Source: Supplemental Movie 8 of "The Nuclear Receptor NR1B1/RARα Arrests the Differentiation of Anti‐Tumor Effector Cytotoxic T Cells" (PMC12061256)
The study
The authors use mouse CD8 T cells that are normal (WT), lack RARα (RARα-KO) or overexpress it (RARα-TG). They give them a chimeric antigen receptor (CAR) against human CD19 and culture them with mouse tumor cells carrying human CD19.

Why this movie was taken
It is one of eight movies of the live cytotoxicity assay. Tumor cells, B16 melanoma or MC38 colon carcinoma, were seeded a day earlier; CAR T cells were then added and wells imaged in an IncuCyte at 10×. The file gives no tumor line, T cell genotype or cell ratio; by movie order it may be MC38-hCD19 with RARα-TG cells, but this is unsure. Grey is the transmitted-light image. Red marks objects positive for a caspase-3/7 reagent (dying cells) of at least 150 µm², a size limit meant to exclude dead T cells. One panel, about one frame per hour, clock 0 to 16 h. Field 1.75 × 1.29 mm, scale bar 400 µm.

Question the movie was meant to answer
Does caspase signal appear among the tumor cells in this well, and if so when, where and how much?

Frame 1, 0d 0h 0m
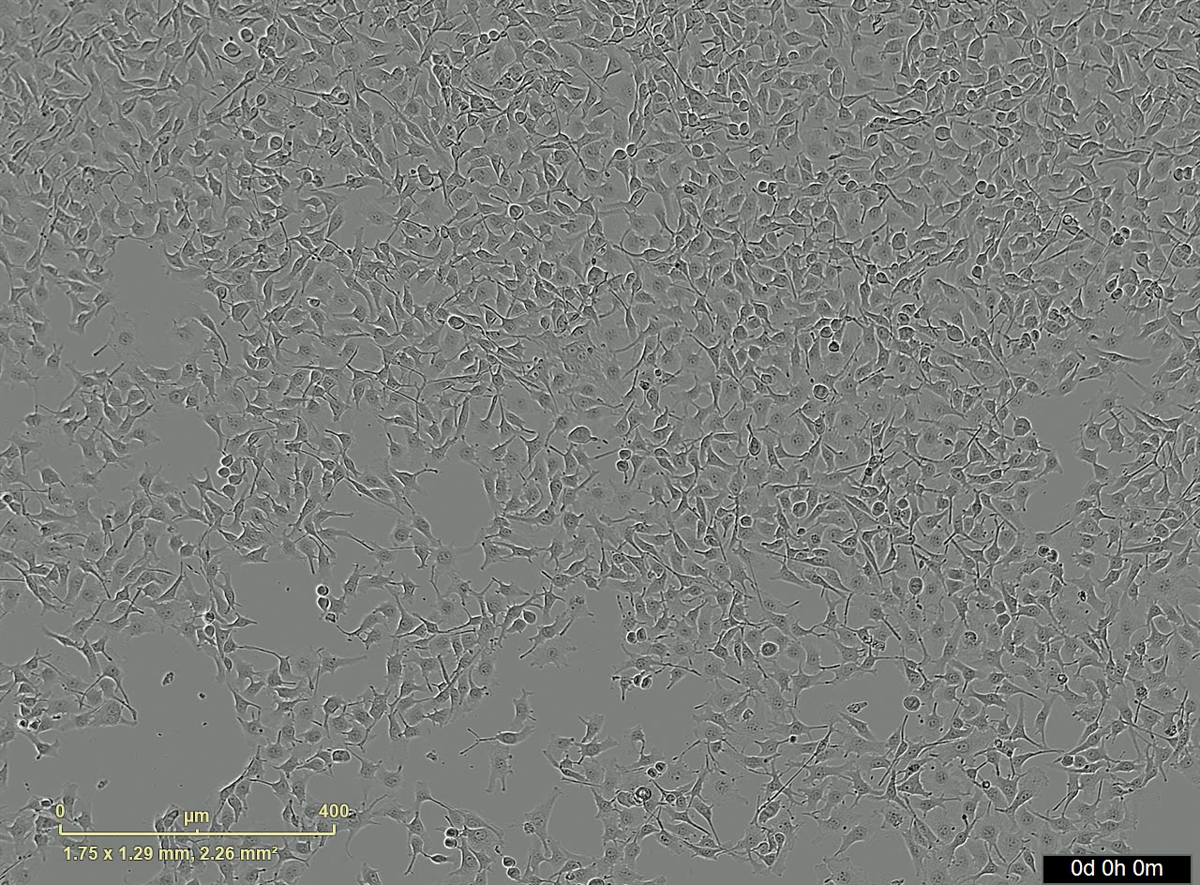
This system pairs adherent mouse tumor cells, which display human CD19, with CD8 T cells whose CAR recognises it. In other work, CAR binding makes a T cell form a synapse and release perforin and granzymes. Granzyme B then activates caspase-3 in the target, directly and through mitochondria, and Fas ligand can add a slower death signal. The caspase-3/7 reagent therefore reports targets already committed to apoptosis, which lags behind contact. The experiment asks whether these T cells, possibly overexpressing RARα, drive the tumor cells to that point, and how fast.

At time zero the tumor population is intact and healthy: no caspase-positive object is marked, and most cells are flat, spindle-shaped or polygonal, with thin processes and visible nuclei. They form a nearly continuous layer on one side of the field and thin into a looser network with bare gaps on the other, probably from uneven seeding. Scattered round, refractile cells, some in pairs and roughly 20 µm across, are probably dividing or loosely attached tumor cells. They look large for T cells. I cannot confidently identify T cells among the few smaller bodies, so they may be sparse, still settling or hard to resolve at 10×. Engagement is not yet evident.

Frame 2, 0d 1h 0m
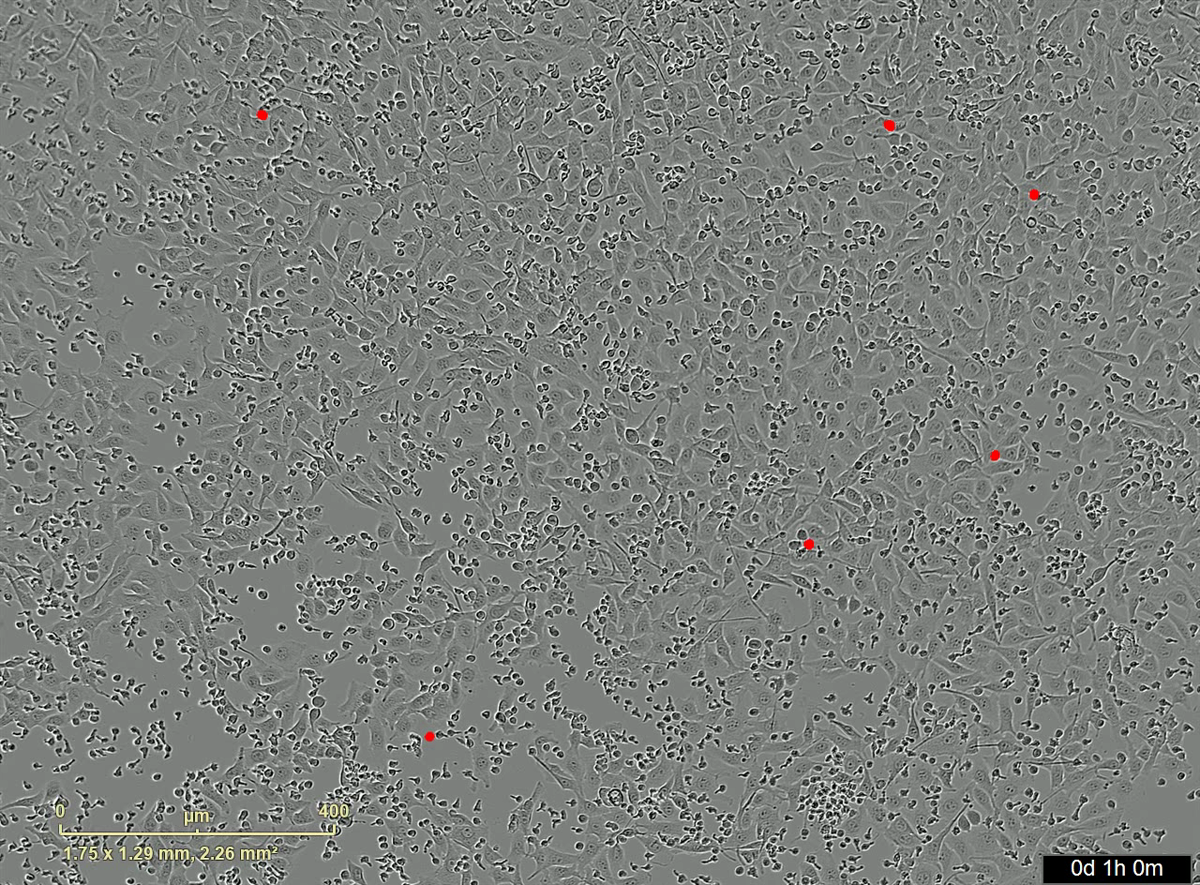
The CD8 T cells have now reached the tumor layer. Roughly two thousand compact cells, about 10 µm across, lie over the tumor cells and in the bare gaps. Their near absence an hour ago means the first frame preceded their settling, rather than T cells being hard to resolve at 10×. Many are teardrop-shaped or tailed, the polarized form of crawling, activated T cells. Others form grape-like clusters, which could be gathering on targets, T cell-to-T cell adhesion or clumps carried over from culture.

The tumor cells remain attached and have spread flatter, with fewer thin processes and narrower gaps. Tumor cells in a companion well that shows no T cells flatten the same way over this hour, so this is probably recovery from handling or a response to fresh medium, not to T cells.

Six scattered caspase-positive objects have appeared, a tiny fraction of the tumor population. Granzyme can activate caspases within an hour, but the well without T cells shows about 30 at this time, so background tumor death after handling explains these six at least as well as first kills. At about 15 µm they barely exceed the size limit, and clumped dying T cells also remain possible.

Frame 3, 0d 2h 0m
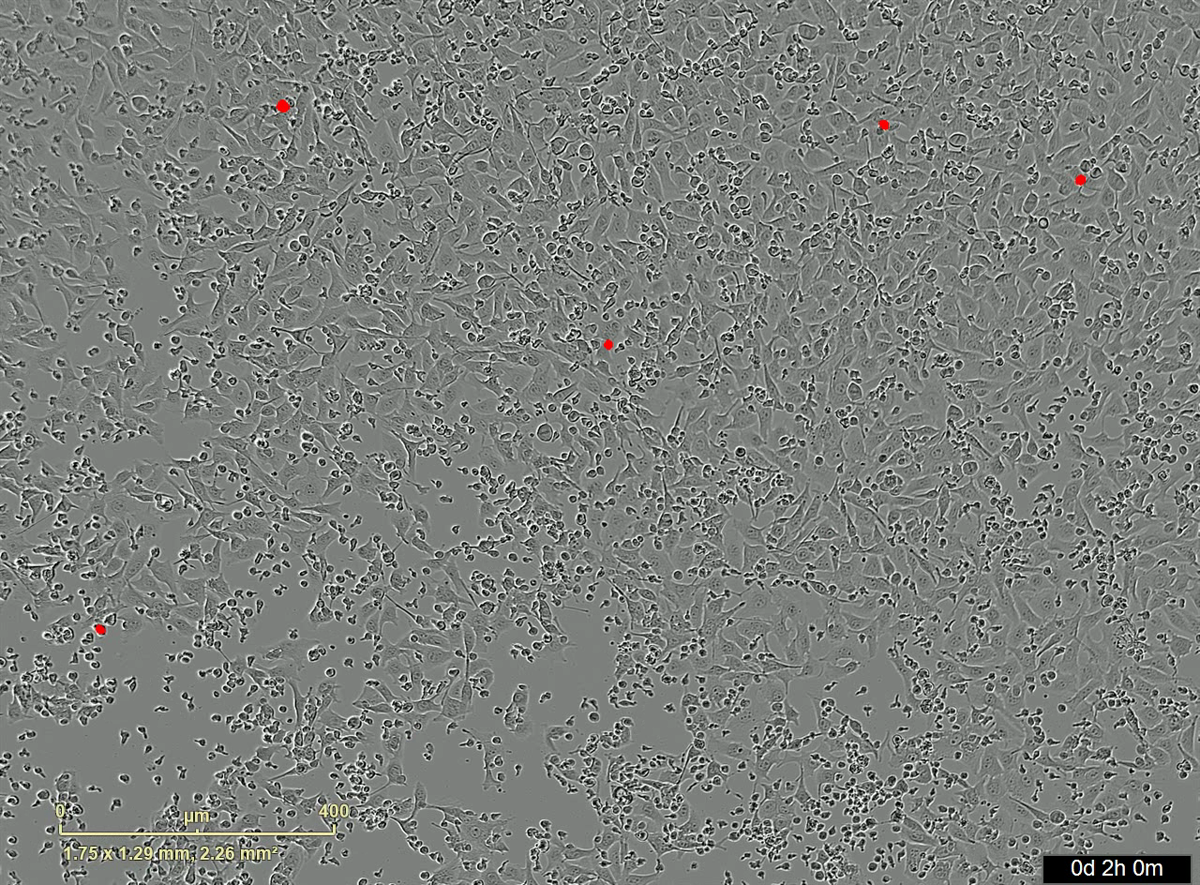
The T cells appear to be engaging the tumor layer, but they have not yet produced a rising wave of caspase activation. Many now sit in tighter knots on tumor cells, with fewer lying singly over the layer. This fits CAR-driven adhesion and synapse formation, though contact alone cannot show granule release, and T cell-to-T cell clumping remains possible.

Beneath and beside some knots, tumor cells that were flat and polygonal have become narrower, more spindle-shaped and sharply outlined, and a few large cells are round. Early injury or reaction to T cell contact could cause this retraction; ordinary movement and division could add to it. Most of the layer stays attached with visible nuclei.

Caspase-positive objects number five, against six before. One or two appear to persist near their earlier positions, at least three are gone and some are new. Such turnover suggests loose dying cells that drift, or signals near the size limit, so sustained tumor killing is not yet established.

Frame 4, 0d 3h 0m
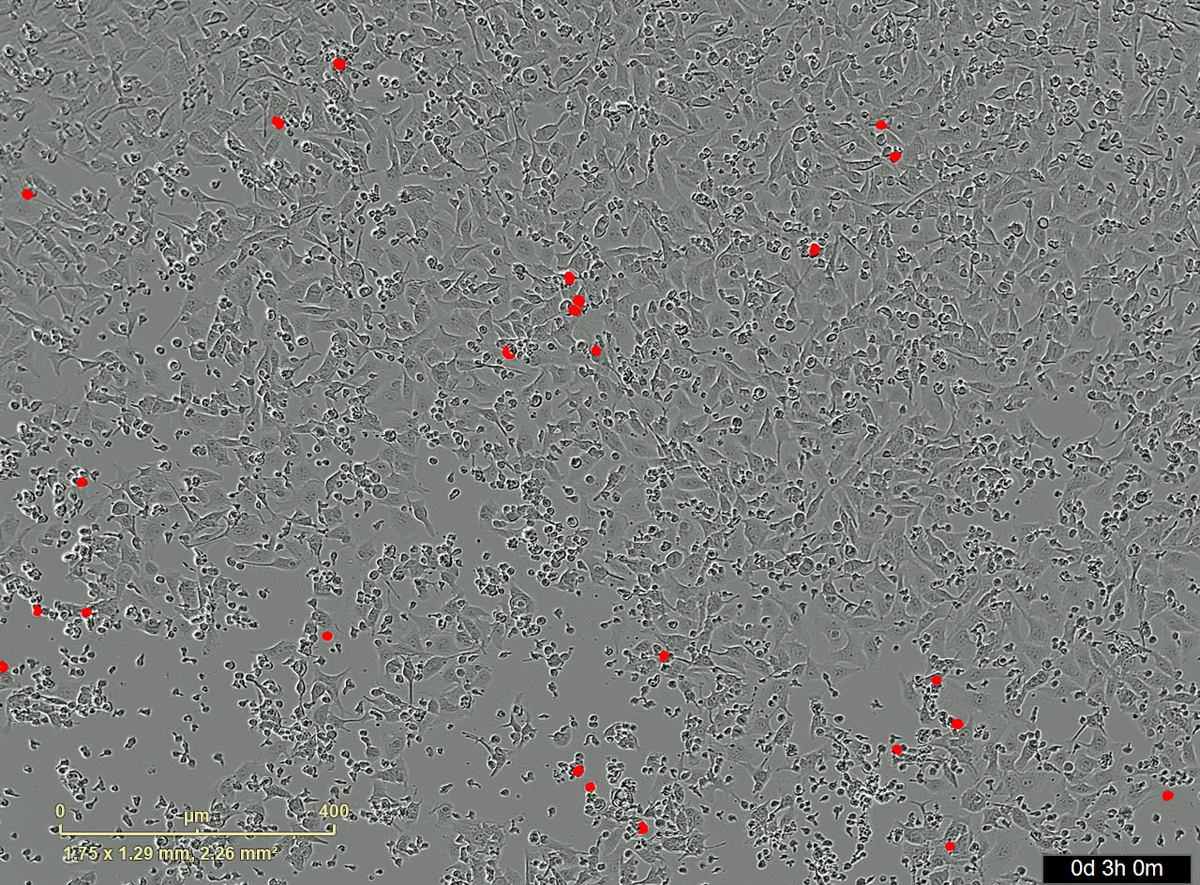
The CAR T cells have probably begun productive killing: caspase-positive objects have jumped from five to about 25, a fivefold rise. A companion well without T cells shows about 16 at this hour but is falling, so the direction, more than the number itself, argues for T cell attack. A delay of roughly two hours after the T cells settled fits the time needed for contact, granzyme delivery and caspase activation, with the reagent signal trailing behind. Several positive objects abut knots of T cells, and a few lie close together, as local attack or serial killing could produce. Hourly frames cannot show which T cell struck.

Four of the five earlier signals have a possible counterpart, but most lie some 20 to 35 µm away. Drift of loose dying cells, or replacement by a neighbor, therefore remains possible. More than half of the positive objects lie in the sparser part of the layer, where T cells probably outnumber the local tumor cells.

T cell clusters have grown more compact, yet most tumor cells remain flat with visible nuclei, so only a small minority are committed to death. Clumped dying T cells could still account for some of the signal.

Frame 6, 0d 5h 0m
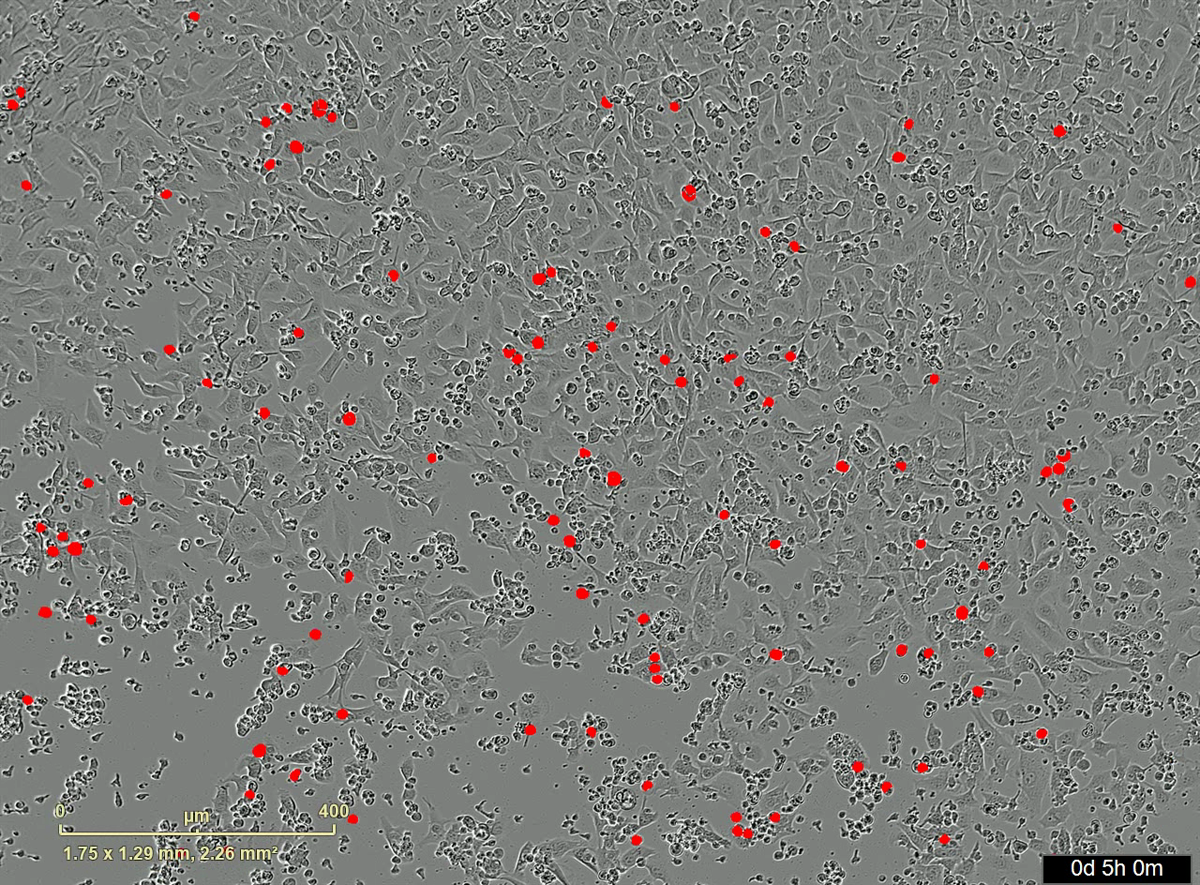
The CAR T cells are now killing tumor cells across the whole layer. Caspase-positive objects rose from about 25 to nearly 60 after one hour and roughly 95 after two, too steady a climb for the earlier turnover or sporadic background death. New signals arise at scattered sites and now reach well into the dense layer, which points to many independent T cell encounters rather than a spreading front. Several form tight groups of three or more, where one T cell cluster has probably hit neighboring targets, or one target has fragmented.

T cells have gathered into larger knots, leaving fewer single cells in the gaps. Activated T cells also bind one another through LFA-1, so knots need not mark targets. Tumor cells near some knots look narrower and the layer has loosened locally, yet most remain flat and nucleated. The count accumulates persistent signals as well as new deaths, and clumped dying T cells may still contribute.

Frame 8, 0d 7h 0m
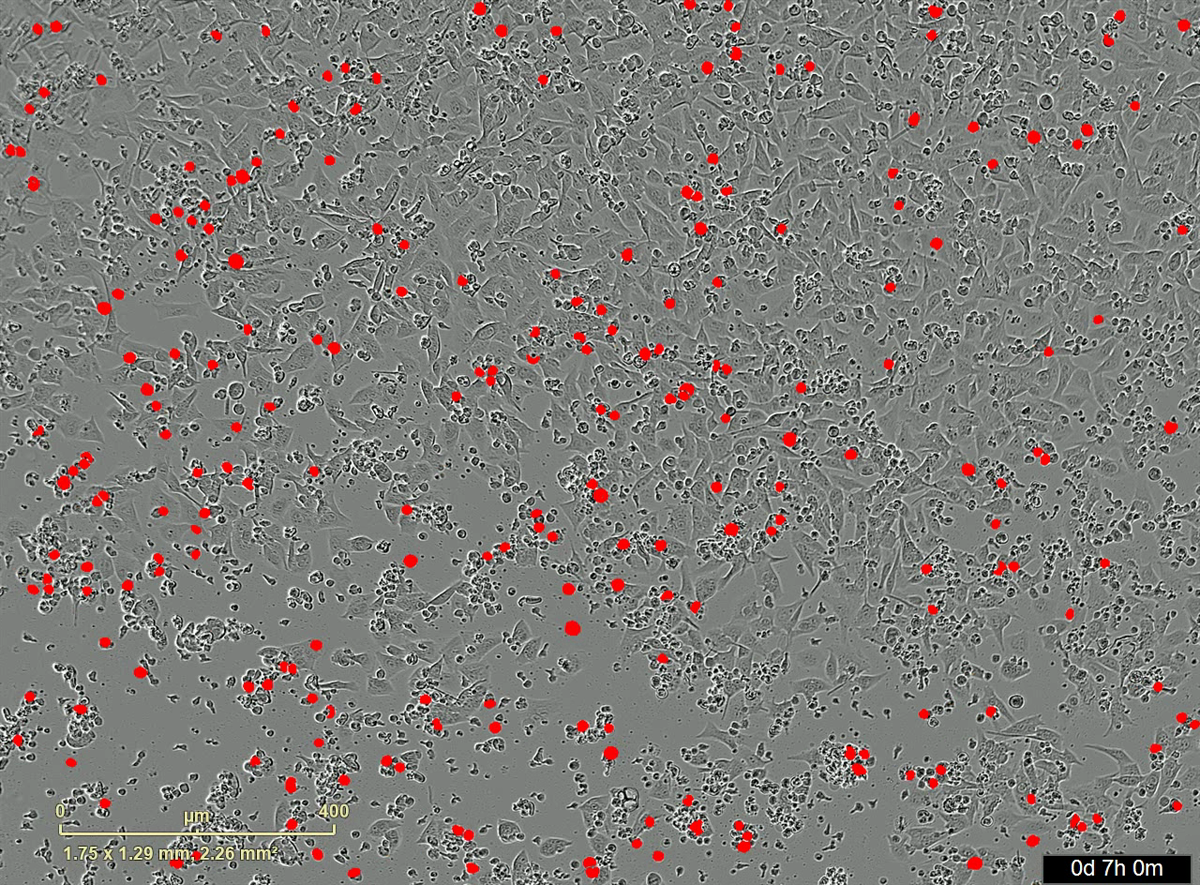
The CAR T cells are killing faster: caspase-positive objects rose from roughly 95 to about 140 in the first hour and to about 225 in the second, a gain twice as large. Signals now dot the densest part of the tumor layer, where few showed two hours ago. More T cells have probably completed a synapse, while some that killed early may have moved to second targets, though hourly frames cannot show this.

Dying cells also leave the count. A large signal beside one T cell knot persists throughout, but a row of three on another drops to one. The total is therefore closer to a net balance than a simple accumulation, with corpses probably detaching or fragmenting below the size limit. More fine particles lie in the bare gaps, consistent with apoptotic debris.

Around some knots, tumor cells are narrower and local gaps wider, yet many remain flat and nucleated, so most of the layer survives. Some positive objects may still be clumped dying T cells.

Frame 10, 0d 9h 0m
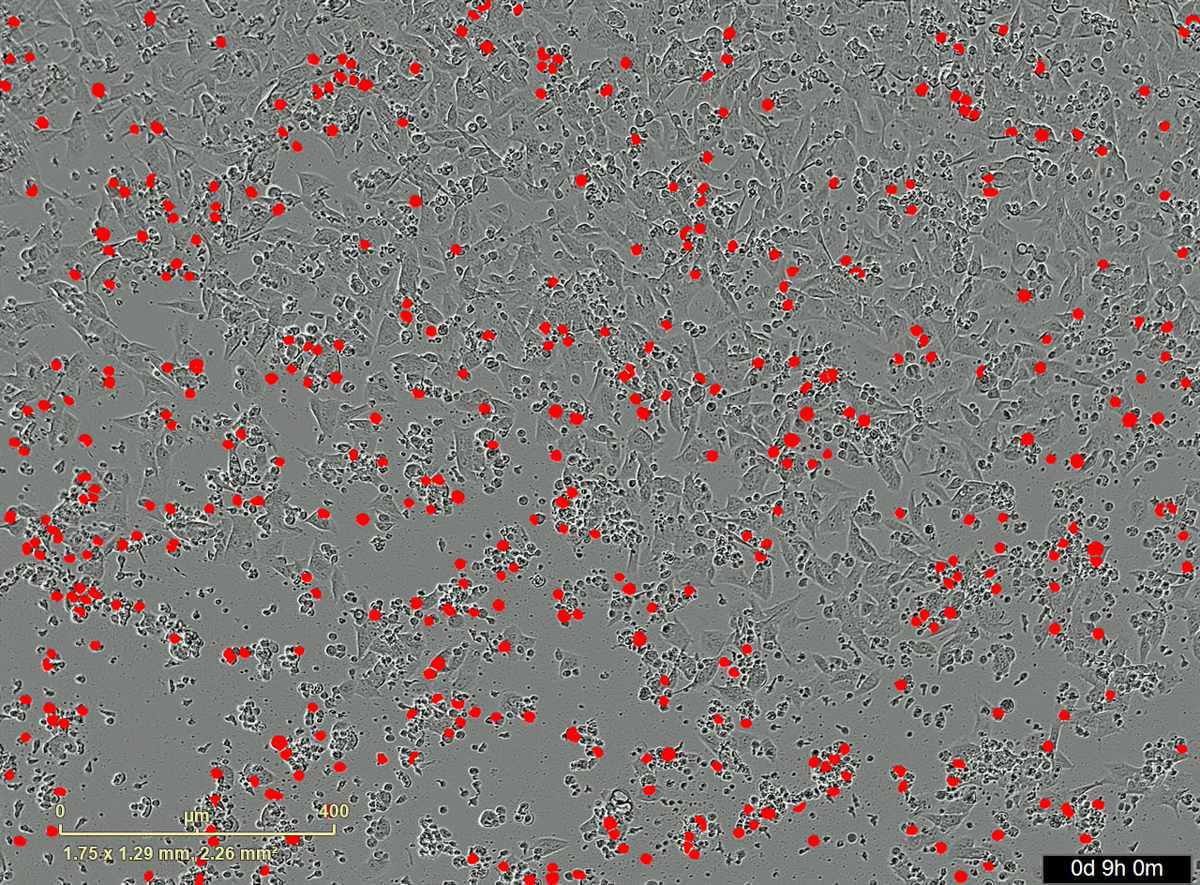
The CAR T cells are sustaining the attack: caspase-positive objects rose from about 225 to roughly 325 in the first hour and about 385 in the second. The first hour's gain is the largest so far and the second is smaller. Loss of corpses, or neighboring signals merging into one object, could hide a faster killing rate.

Death is now concentrating on T cell-laden clumps. In the sparser part of the layer, groups of five or more positive objects crowd onto knots that carried only a few before, probably because several T cells strike neighboring targets there. Between these knots the remaining flat tumor cells form smaller islands separated by wider bare gaps, with some cells drawn into narrow, pointed shapes. Apoptotic rounding and detachment would open such gaps, although migration and retraction of live cells could contribute.

The dense layer gains signals too but stays largely covered by flat, nucleated cells, perhaps because each T cell faces more targets there. Dying T cells within the knots could still inflate the count.

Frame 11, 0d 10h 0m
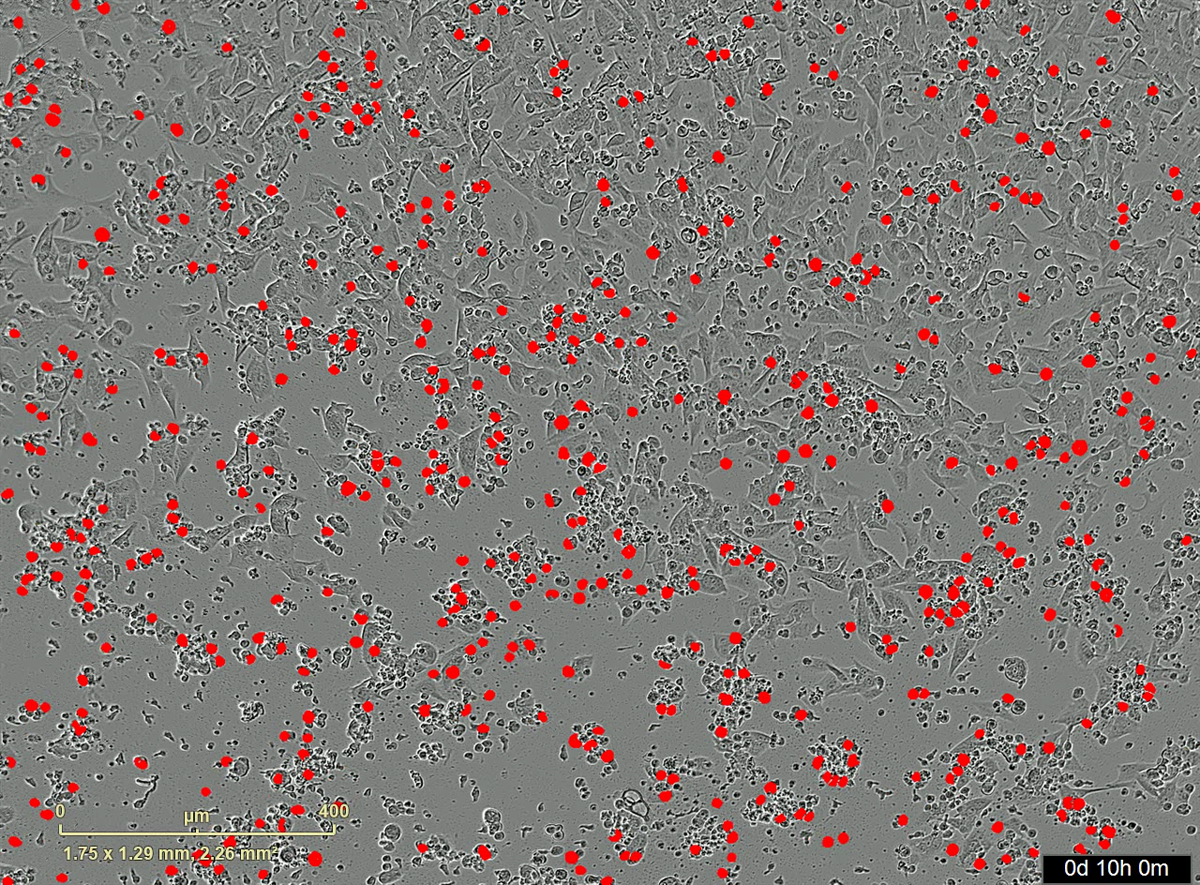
The CAR T cells are now concentrating their killing inside the dense tumor layer too. Caspase-positive objects rose from about 385 to roughly 460, but the gain is uneven. One T cell-laden patch in the dense layer went from about ten to nearly twenty signals, and another, near the layer's edge, at least tripled. At that edge, tumor cells that had held thin processes across a gap are gone or pulled back, and about seven round positive objects lie in the opened space, which shows attached cells being lost as death spreads. Local T cell build-up and serial killing could both produce this.

In the sparser part, one crowded knot lost several of its tightly packed signals, probably because corpses fragmented, detached or fell below the size limit. Fewer intact targets may also remain there, so a falling local signal need not mean weaker T cells.

The last tumor cells between knots are also being affected: an isolated flat cell now has a caspase-positive object against it. Yet large knots still carry few signals relative to their size, so T cell crowding alone does not predict death. Many flat, nucleated cells survive.

